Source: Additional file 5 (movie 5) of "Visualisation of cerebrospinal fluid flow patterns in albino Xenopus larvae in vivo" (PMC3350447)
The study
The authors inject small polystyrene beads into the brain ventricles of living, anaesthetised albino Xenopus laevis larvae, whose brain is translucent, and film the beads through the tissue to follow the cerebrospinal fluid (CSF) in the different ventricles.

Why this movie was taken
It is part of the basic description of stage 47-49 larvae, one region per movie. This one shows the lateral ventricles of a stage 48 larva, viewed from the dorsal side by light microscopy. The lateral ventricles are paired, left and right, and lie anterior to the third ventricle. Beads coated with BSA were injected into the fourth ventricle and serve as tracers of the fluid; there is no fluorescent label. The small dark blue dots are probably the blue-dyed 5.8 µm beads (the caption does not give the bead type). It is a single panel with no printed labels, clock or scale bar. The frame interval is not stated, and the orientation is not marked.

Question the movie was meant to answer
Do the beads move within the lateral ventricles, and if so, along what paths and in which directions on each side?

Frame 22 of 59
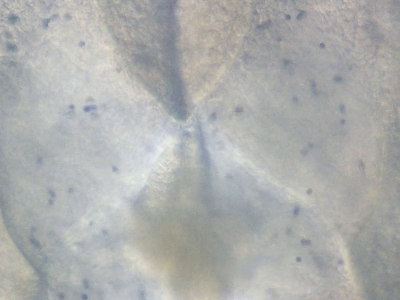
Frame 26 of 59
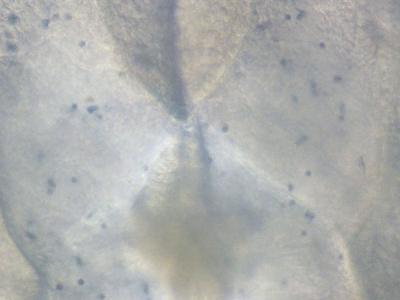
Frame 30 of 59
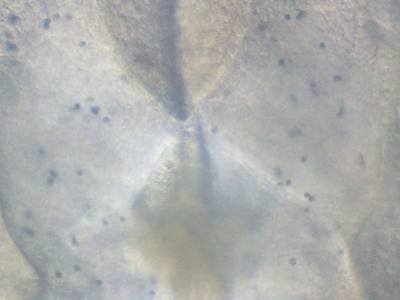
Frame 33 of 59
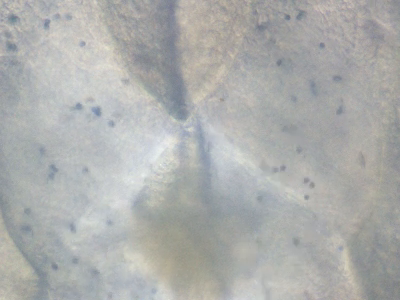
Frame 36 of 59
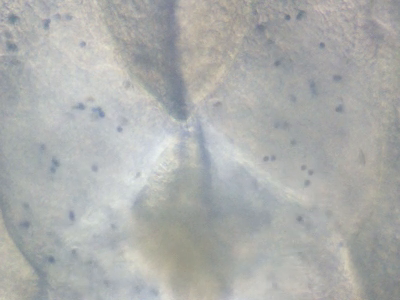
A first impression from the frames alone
The small eddy may be the vortex core of the whole hemispheric circulation. Frames: a bead creeps toward the waist (20-29), shifts medially (30-35), turns away from the waist (36-42), moves laterally (about 42-47), then passes close to its frame-20 position around frame 49 and repeats the first half of the path. The orbit is only a few bead diameters wide, and one turn takes roughly thirty displayed frames. It rotates in the same sense as the large circuit: with the outflow on its medial side and with the return stream on its lateral side. Inference: the notes treat it as a separate small eddy, but an orbit of this sense between the two opposing streams is what the centre of the main vortex would look like. If so, particles there could be retained rather than passed on. Bead identity is uncertain around frames 38-45, where another blurred bead overlaps it.

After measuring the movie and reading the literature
One tracer bead circles inside a flow bend
In the fluid of one living tadpole's forebrain, a single tracer bead goes round the same tiny loop for about 1.7 turns while other beads stream past it, a closed path that the published half-circle flow does not include.

Cerebrospinal fluid in the tadpole's lateral ventricles is published as a semicircle: forward along the outer wall, across, and back along the inner wall. The first reader saw a bead make a tiny loop in one hemisphere and suggested that it marks the core of the whole circulation. The loop is real. That larger claim is not shown.

The decisive weaknesses come first. Among 12 other tracks passing close to the loop, 6 turn with it and 6 against. Behind it, 0 of 29 vectors have the sense needed to close a circle. All three medial return beads bend away toward the choroid plexus, and the large arcs have no common centre. Depth cannot be measured in one focal plane, and no other decoded movie resolves the lateral ventricles.

The loop itself is better documented than the reader thought. Tissue drift is negligible. A cut between frames 3 and 4 leaves frames 4-59 as one continuous record. One bead can be followed through all of it, from either end, for about 1.7 clockwise turns, with a lap of about 28 frames and returns within about 1-2 px. The doubtful frames 38-48 stand well above a shuffled-frame control, so two beads are very unlikely.

Part of the setting fits a core. Beads on the lateral side run anteriorly, medial ones run posteriorly several times faster, and the loop lies between. Lateral and anterior vectors agree with its sense almost without exception. One other bead sweeps 159 degrees around the same centre.

My reading, at about even odds, is a small recirculating pocket inside the U-turn. The main alternative is a tilted or helical path beneath streams at other depths: the bead loses contrast at the posterior end on both laps, and the contrary tracks are all medial or posterior. What is seen is one closed orbit by one bead in one hemisphere of one larva. A pocket of fluid is inferred; cause, cilia and retention in general are untested.

The source does not describe a closed orbit; Figure 3d has unlabelled streaks at the site and arrows only for the large arc. Figures 1 and 2 show no flow. The nearest paper opened describes circular forebrain flow in Xenopus from the side. What remains new is a dorsal-view closed path beside the choroid plexus: modest, and a new case of a known kind.

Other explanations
A. Two beads each make half the loop: about 3%. Against: continuous track, same from both directions, far above shuffled frames.

B. A helical or depth-tilted path, seen in projection under separate streams at other depths, so the bead is not the core of the visible stream: about 30%. For: contrast loss at the posterior end on both laps, and 6 of 12 neighbouring tracks turning the other way. Against: 1 other bead sweeps 159 degrees in the same sense. One focal plane cannot settle it.

C. The first reader's strong form, the centre of one closed whole-hemisphere vortex: about 10%. For: sense and opposing streams. Against: no posterior closure, scattered arc centres, mixed neighbours.

D. A bead tethered to a wall or cilium: about 5%. The source reports beads stuck to cilia in the third ventricle; that movie could not be decoded, so the direct comparison was not made. Against: the anterior end shifts between laps from y 222 to 219 and speed varies round the loop.

E. Drift or a looped file: rejected. The remaining about 2% is unassigned.

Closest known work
Nearest opened: PMC6470164 (opened), Xenopus tadpole optical coherence tomography: a circular telencephalic flow field (FF1) and an oppositely turning diencephalic one. Same: rotating flow in the forebrain ventricle. Differs: midsagittal side view, the two lateral ventricles treated as one, no single-particle closed orbit in the passages read. Left as new: one bead's closed path in dorsal view beside the choroid plexus. 
PMC3350447 (source, opened): same movie, semicircle only. 
PMC7731788 (opened): same five fields with speeds; multiplanar circulation after bead injection at stage 49. 
PMC3848805 (opened): Xenopus cilia and bead flow; no lateral-ventricle swirl in passages read. 
PMC12344991 (opened): zebrafish model with cilia-driven vortices and compartmentalised solutes. 
PMC7017332 (opened): mouse third-ventricle whirls that subdivide the volume. 
PMC11870595 (opened): mouse lateral-ventricle microflows redirected by circular cell groups. 
PMC6345627 (not available): zebrafish ventricle compartment paper, so prior reports there are unchecked.

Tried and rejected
Automatic rotation-centre scoring depended on the window: (96-100,190-194) at 30 px and (84-108,122-174) at larger windows, all anterior of the orbit. The linker misses the fast medial stream, so I do not treat this as decisive, but it does not support the orbit as the main centre. Medial beads were read by hand and refined to local maxima. A cubic fit put the zero of anterior-posterior speed near x=102, inside the orbit's lateral edge, with hand-entered medial values: rough only. The second bead's frame 53-54 link is a 9 px step, so its sweep is quoted only to frame 53. A mirrored orbit on the right was sought and not seen, but tissue blur means absence is not established. The tethered-bead comparison with S3 failed to decode.

